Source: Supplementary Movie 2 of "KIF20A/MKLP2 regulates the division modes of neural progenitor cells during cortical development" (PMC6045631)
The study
The authors ask whether the mitotic kinesin KIF20A has a role in what the daughters of dividing neural progenitor cells become in the embryonic mouse cortex. One approach is to lower KIF20A with a small hairpin RNA (shKif20a) and follow single cells in live culture, against a scrambled control shRNA.

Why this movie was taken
It follows dissociated cells from embryonic day 13.5 cortices of Dcx-mRFP reporter mice, infected with lentivirus about a day before imaging. Green is GFP, which marks cells expressing the shRNA. Red is mRFP driven by the doublecortin (Dcx) promoter, which reports an emerging neuronal fate; a cell with both looks yellow to orange. It is a single merged panel of the GFP and RFP channels; Movie 1 shows the same field in phase contrast and RFP. Images were taken every 12 min in a recording of about 48 h; the clip has 78 frames, with no clock or scale bar visible. The movie legend does not say which shRNA is used here; the matching figure suggests the scrambled control.

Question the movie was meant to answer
Does the followed green cell divide, and do it and any daughters turn on the red neuronal reporter?

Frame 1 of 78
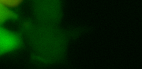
These are cortical progenitors taken from the embryonic day 13.5 mouse brain, a stage when radial glia and intermediate progenitors are still dividing while many daughters leave the cycle as neurons. A division can yield two progenitors, a progenitor and a neuron, or two neurons. KIF20A works late in mitosis, at the central spindle and in cytokinesis, and the study asks whether it also influences that choice. GFP here reports that the lentivirus has delivered its shRNA, probably the scrambled control, so this would be the baseline behaviour. Doublecortin is a microtubule-binding protein of young neurons, and mRFP from its promoter marks commitment, with a delay while the protein is made and matures.

At the start the cells express GFP at very different levels, as expected a day after infection with variable viral dose. One compact cell is strongly GFP-positive with no evident mRFP, so it has not visibly entered the neuronal programme. A neighbour at the field's edge carries both reporters and is probably already a young neuron. Beside them, a broad, weakly GFP-positive area with a tapering process looks like one or more flattened, well-attached cells, also essentially without mRFP. No cell is visibly dividing, and which one is followed is not yet clear.

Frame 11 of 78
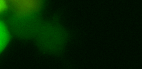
The weakly GFP-positive cell has divided. It withdrew its tapering process, contracted, and by frame 5 was a smooth, brighter ball, as mitotic cells become when they loosen their adhesions and stiffen their cortex. One frame later two rounded bodies of similar GFP sat in its place, joined at a narrow neck with a notch on either side, so anaphase and furrow ingression fell within a single 12-min step (0.8 to 1.0 h). The phase-contrast movie of the same field shows the same rounding and the same paired daughters. This is the stage at which KIF20A acts, and cytokinesis here went to completion.

The daughters have stayed in contact. The outer one has lost its smooth round outline and puts out short protrusions, so it is re-attaching. Neither shows mRFP of its own, which this soon says little about fate because the reporter lags commitment. The mRFP now above the inner daughter probably belongs to a neighbouring young neuron that has shifted over it. The strongly GFP-positive cell briefly extended a protrusion, withdrew it and is moving out of view, without visibly dividing.

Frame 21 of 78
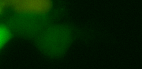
The two daughters stay together as distinct, touching cells, with a dim boundary between them in GFP and a clear one in phase contrast, as expected of sisters that have finished cytokinesis and keep their adhesion. They behave differently: the inner daughter stays broad and flattened against its neighbours, while the outer one is more compact and sends short-lived extensions into the free space, latterly away from its sister. It is probably testing for adhesion through actin-driven protrusions, and its position at the edge of the cluster may be reason enough for the difference.

Neither daughter has gained mRFP, so neither shows neuronal commitment yet, about 3 h after their division. The mRFP signal comes from at least two Dcx-positive neighbours. The brighter one slid past the pair and out of view within a few frames, which fits a motile young neuron, while the dimmer one remains against the inner cell. The strongly GFP-positive cell swelled into view once, pressing on the inner daughter, then withdrew; it lingers at the edge, undivided as far as we can see.

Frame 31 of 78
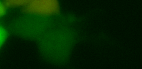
The two weakly GFP-positive cells remain attached and uncommitted, and their contact has tightened. The gap between them was clearest while the outer cell was rounded midway through the interval. It then nearly vanished as the cells pressed together or partly overlapped, and the outer cell became longer. Two bodies can still be made out, so fusion is unlikely; adhesion molecules such as N-cadherin probably hold them. Faint processes keep reaching into the free space beyond the pair, now with a small blob on one, but which cell owns them is unclear. The outer cell's rounding did not lead to a division.

Neither cell has gained mRFP of its own. The Dcx-positive neighbour beside the inner cell persists, showing that the reporter is readable here, though a recent daughter might still be in the lag. The strongly GFP-positive cell pushed a broad, pointed protrusion to the inner cell and withdrew it, probably exploratory actin-driven motility. Another bright cell, carrying some mRFP as well, briefly moved in beside it and then partly retreated.

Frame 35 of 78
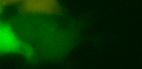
The strongly GFP-positive cell has become the active one, moving back in and pushing a process along the underside of the inner cell toward the outer one. It first bulged forward with a ruffled, scalloped front, then drew this out into a tapering process with a broader, dimmer tip. The tip is probably dim because it is thin and holds little GFP-filled cytoplasm. Actin-driven protrusion followed by adhesion would produce this sequence, with the cell body following. The cell remains undivided, without evident mRFP, so motility here need not mean neuronal commitment.

The weakly GFP-positive pair packed together further. The outer cell was briefly compact and rounded, then flattened against its partner, and the notch between them filled in. They probably spread or overlap, though haze from the bright neighbour may hide their boundary; fusion is not shown. Neither has gained mRFP, while the Dcx-positive neighbour keeps its signal, so their fate remains open.

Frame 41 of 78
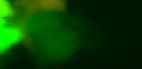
A Dcx-positive young neuron has probably pushed a process between the strongly GFP-positive cell and the inner cell of the pair. Weak mRFP first bulged down from the Dcx-positive neighbours, then formed a thin band running through the gap and past the bright cell's tip. Its continuity with those neighbours favours an extending or migrating cell over a new reporter switch-on, although overlapping cells make ownership uncertain. The inner cell meanwhile drew back from this side and became more compact, perhaps displaced.

The strongly GFP-positive cell withdrew its long process almost at once, so that probe did not lead its body forward; it later advanced again as a blunt wedge, undivided. The brighter cell carrying some mRFP also returned beside it.

The weakly GFP-positive pair separated into two clear bodies again, which argues against fusion. The outer cell formed a tapering extension, then rounded. Neither has clear mRFP of its own, and the late GFP rise is shared across cells, so it need not mean increased expression.

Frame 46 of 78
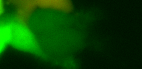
The strongly GFP-positive cell now advances behind a renewed probe. A small ruffled patch appeared below the pair, and similar ones then lay under the outer cell. They carry GFP but no mRFP and are brighter than the pair, so they belong to this cell rather than to the Dcx-positive process nearby. Only afterwards did a bright wedge push into the gap and taper continuously to that dim, broad tip. This order fits a thin, actin-rich leading process that adheres first, with the cell body following, unlike the earlier withdrawn probe. A sharp step in GFP within the wedge suggests that two bright cells overlap here. No division is evident.

The Dcx-positive process in the gap first thickened into a rounded end and sent a thin tip beneath the pair. It then pulled that tip back one step before the wedge filled the gap, and in the last step the swollen end left too, leaving a stub beside the inner cell. It has therefore withdrawn rather than merely been masked, though whether the wedge drove it out is not shown.

The weakly GFP-positive sisters stay in contact, flattened together. Neither has gained mRFP, so neuronal commitment is still not shown.

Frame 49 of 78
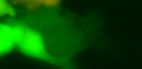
The strongly GFP-positive material has now moved its bulk forward into the gap, as expected when a cell body follows an anchored leading process. The front of the wedge swelled into a bright, rounded body over three frames, while the process ahead of it thickened into an unbroken strand beneath the pair. Actomyosin contraction and microtubule-based pulling probably drive this, as in other migrating neural cells. The sharp internal step gave way to two bright bodies joined by a dimmer, notched waist. That favours two touching cells, and no mitotic rounding came before it, here or in phase contrast, so a division is not supported.

The Dcx-positive neighbours drew back. Their process left a hair-thin mRFP line along the front body's edge, which went in the last step, as a retraction strand would. Separately, the bright bodies themselves now carry a weak, diffuse mRFP signal, far dimmer than in the Dcx-positive neighbours. Some could be spill-over from intense GFP, but equally bright GFP earlier gave almost none, so early or low Dcx promoter activity is possible.

The weakly GFP-positive sisters spread into the vacated space and their boundary is hard to resolve in GFP. They still lack mRFP.

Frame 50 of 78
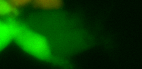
The front GFP-positive body keeps advancing beneath the inner cell and is stretching as it goes, more like a migrating cell following its leading process than a newborn daughter rounding up. Its leading edge moved further along that process, so less process remains exposed ahead of it. The body changed from rounded to a tapered spindle, and its GFP dimmed, probably because its cytoplasm is spread thinner, though a slight dimming elsewhere suggests some of the drop is imaging.

The notch behind it deepened as the rear body drew back, but a broad GFP-filled bridge still joins them. This fits two touching cells pulling apart; nothing here looks like cytokinesis.

The thin mRFP line along the front body's edge is gone, which fits withdrawal of the Dcx-positive process, while the weak, diffuse mRFP within both bright bodies persists and so belongs to them. The weakly GFP-positive pair has pulled in its faint outer margin, and two lobes are again faintly discernible, the outer ending in a blunt point. Neither has gained mRFP.

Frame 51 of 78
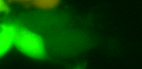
The front GFP-positive body has stopped advancing and recoiled slightly, so the steady advance I described at frame 50 has not continued. It shortened from a spindle into a plumper, brighter body, as its cytoplasm would if it gathered back together, though GFP also rose in the rear body, so part of that is probably imaging. The process ahead thinned to a barely visible strand, while a small ruffled, spiky patch appeared beyond it. This could be the process's actin-rich tip still attached as the cell body slackens, or a protrusion from another cell.

The rear body pressed forward against the front one, and the broad bridge became a narrow, dimmer seam with a sharper edge. Phase contrast of the same field shows a bright border here too, so these are two touching cells.

The weakly GFP-positive sisters again look like two bodies, the outer now a smoother oval, and neither carries mRFP. Both bright bodies show weak mRFP, much dimmer than in the Dcx-positive neighbour, so they may be at an early stage of neuronal commitment.

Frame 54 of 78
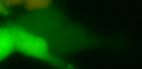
The front GFP-positive body has re-engaged its leading process. The process, barely visible after the recoil, refilled from its base over three frames into a thick, tapering strand ending in a small bright tip, and the body's front edged forward. Cytoplasm probably flowed into a process that had stayed anchored, which supports reading the earlier spiky patch as its own tip; regrowth along the same path is also possible.

The seam behind this body faded into a broad, nearly even GFP bridge with only a shallow notch on its lower side. Two cells pressing together and partly overlapping would do this, since their fluorescence then sums along the line of sight. A furrow closing in cytokinesis should narrow instead, so division is not supported. The drop in GFP is shared by other cells, so it is probably imaging.

The weakly GFP-positive pair was clearly two ovals before pressing together again, while the outer cell drew out a faint taper away from its partner. Neither has gained mRFP, which stays strong in the Dcx-positive neighbours and weak in the bright bodies.

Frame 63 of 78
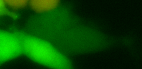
The front GFP-positive cell has carried its body forward into the process it refilled, completing the move that stalled earlier. Its blunt front smoothed into a spindle and the thin strand thickened until body and process formed one continuous taper, as expected when contraction behind and adhesion ahead pull the cytoplasm along. A dim seam returned behind it, then a deepening notch below as the rear body rounded, and phase contrast shows a continuous border there, so these are two touching cells. The front cell carries weak mRFP, two to three times that of the rear cell at the same GFP level, so spill-over from GFP cannot explain all of it. It may be a migrating cell with low Dcx promoter activity, perhaps an early neuron.

The Dcx-positive neighbours pressed down against the inner cell as two rounded bodies, and the cell behind them, carrying GFP and some mRFP, extended a short process with a bright tip, perhaps a small growth cone. The weakly GFP-positive pair remains two cells; the outer one has become more pointed, with a faint extension away from its partner. Neither has gained mRFP, over 11 h after their division.

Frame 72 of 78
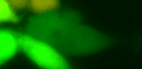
The two strongly GFP-positive bodies are separate cells that keep making and breaking contact. Their seam blurred into a broad bridge, opened into a dark cleft, closed again as they pressed together, then reopened until only a narrow link remained, with the rear cell rounded and the front one tapering back toward it. A cytokinetic furrow should close once rather than cycle, so I favour contractile cell bodies held by adhesion, with overlap hiding the boundary at times. Sisters from an unseen earlier division remain possible. The front cell has largely stopped advancing and keeps its weak mRFP.

The cell carrying GFP and some mRFP moved its body in as a blunt wedge where its small process had been, so that process acted more like a leading process than a settled growth cone.

In the weakly GFP-positive pair, the inner cell ruffled and later pushed out a rounded lobe. The outer cell filled a tapering process with cytoplasm, which then drained back toward the body; phase contrast shows the process itself still reaching outward as a slender shaft, so it thinned rather than withdrew. Neither gained mRFP. GFP rose late in all cells and the background, so probably through imaging.

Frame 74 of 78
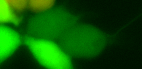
The outer cell of the weakly GFP-positive pair is rounding up, probably on its way into mitosis. Its long taper drew in, leaving a faint patch of GFP ahead of a body that became a smooth, brighter oval; phase contrast shows the same oval with a tuft of fine fibres at its tip. One frame later a straight, hair-thin strand ran from that tip to the field's edge. A retraction fibre, the membrane tether left at old adhesions when a spread cell rounds, fits best because the strand appeared as the body pulled in. A contacting process from an unseen cell is the main alternative. Neither cell of the pair has gained mRFP, over 13 h after their own division. The sisters again show a clear boundary, and the inner one has replaced its lobe with a small point.

The strongly GFP-positive bodies have almost parted: their link dimmed and narrowed as the front cell moved off and the rear one followed, tapering toward it. This supports separate cells joined by a small adhesive contact, though they could be sisters from an earlier division.

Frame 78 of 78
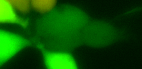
The outer cell of the weakly GFP-positive pair has divided, 14 h after the division that produced it. At frame 75 (14.8 h) it was a smooth, bright ball, and phase contrast shows the halo and dark central mass of a mitotic cell. One frame later (15.0 h) two smaller, dimmer cells stood in its place with a cleft between them: one farther out, the other pressed against the inner cell, where GFP alone shows it as a new lobe. The two dropped in GFP together, as flatter cells sharing one mother's cytoplasm should. A cell that cycles again is a progenitor, so at least one daughter of the first division kept that fate.

The inner cell has not divided and still lacks mRFP. A trace of mRFP in the mitotic ball was gone in its daughters, so it probably reflects the thickness of a rounded cell, and the new cells are too young for the lagging reporter to show their fate.

The thin strand faded and returned, and now brightens away from the outer cell, so a process from an unseen cell may have joined or replaced a retraction fibre. The front strongly GFP-positive cell moved off, stretching its link to the tapering rear cell into a faint, beaded tether, more like strained adhesion or a trailing process than a furrow.

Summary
Dissociated cortical progenitors divide, probe and change contacts; GFP reports shRNA delivery, and Dcx-driven mRFP reports neuronal commitment after a lag. Times assume 12 min per clip frame (15.4 h in all), counted from the start of the clip rather than of the 48 h recording.

The weakly GFP-positive cell rounded at frame 5 (0.8 h) and was two daughters by frame 6 (1.0 h). The sisters stayed in contact, alternately flattening and compacting, without mRFP. The outer one grew a long process, drew it in, rounded at frame 75 (14.8 h) and divided by frame 76 (15.0 h), so three cells descend from the first by the end. Two strongly GFP-positive cells moved in steps: a process was sent out and withdrawn (frames 35–41, 6.8–8.0 h), then a renewed one was followed by the front cell, which recoiled at frame 51 (10.0 h) and advanced again by frame 63 (12.4 h). These cells carried weak mRFP from about frames 46–49 (9.0–9.6 h), more in the front one. Their link stretched into a faint tether by frame 78. Dcx-positive neighbours kept strong mRFP.

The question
The followed green cell divides, and its daughters do not turn on the reporter within the clip. If it is the weakly GFP-positive cell, which its position and the companion phase-contrast movie support, it divided at frames 5–6. Neither daughter gained mRFP in the next 14 h (compare frames 35, 49, 63 and 74), although Dcx-positive neighbours showed the reporter was detectable. The paper's progenitor–neuron and neuron–neuron movies give a yardstick: there mRFP becomes visible in a daughter about 4–6 h after division. The outer daughter's second division at frames 75–76 is direct evidence that it remained a progenitor. The inner daughter had neither divided nor gained mRFP by the end, so its progenitor fate is likely but unproven; the companion movie's legend calls this a progenitor–progenitor division. The fates of the two newest cells are unknown. With the shRNA unspecified, nothing here shows KIF20A's role; as a probable control, it shows that a green progenitor can complete cytokinesis and cycle again.

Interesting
The outer daughter went from its own birth to its next division in 14 h. That is short beside the 26–29 h estimated for intermediate progenitors in the E14.5 cortex (PMC6744691), so it may be a faster-cycling radial glial type or respond to culture. I am confident of the interval, not of the type. PAX6 and TBR2 staining after tracking would help.

The first two daughters stayed in contact for 14 h yet were out of step, one dividing while the other did not. Sister adhesion, perhaps through N-cadherin, might let them keep signalling, for example through Notch. Contact and asynchrony are clear; mechanism is a guess. A cell-cycle reporter, with N-cadherin blockade or a Notch reporter, would test it.

The strongly GFP-positive front cell migrates by probing, advance, recoil and renewed advance while carrying only weak mRFP. It may be a young neuron early in reporter build-up, though some GFP spill-over is possible. Longer imaging with separately calibrated channels and DCX staining would decide.

A Dcx-positive process began to withdraw from the gap at frame 45, as the bright wedge reached it, and was a stub by frame 46. This could be contact repulsion or coincidence; confidence is low. Sparse membrane labelling and Eph/ephrin inhibition could distinguish these.

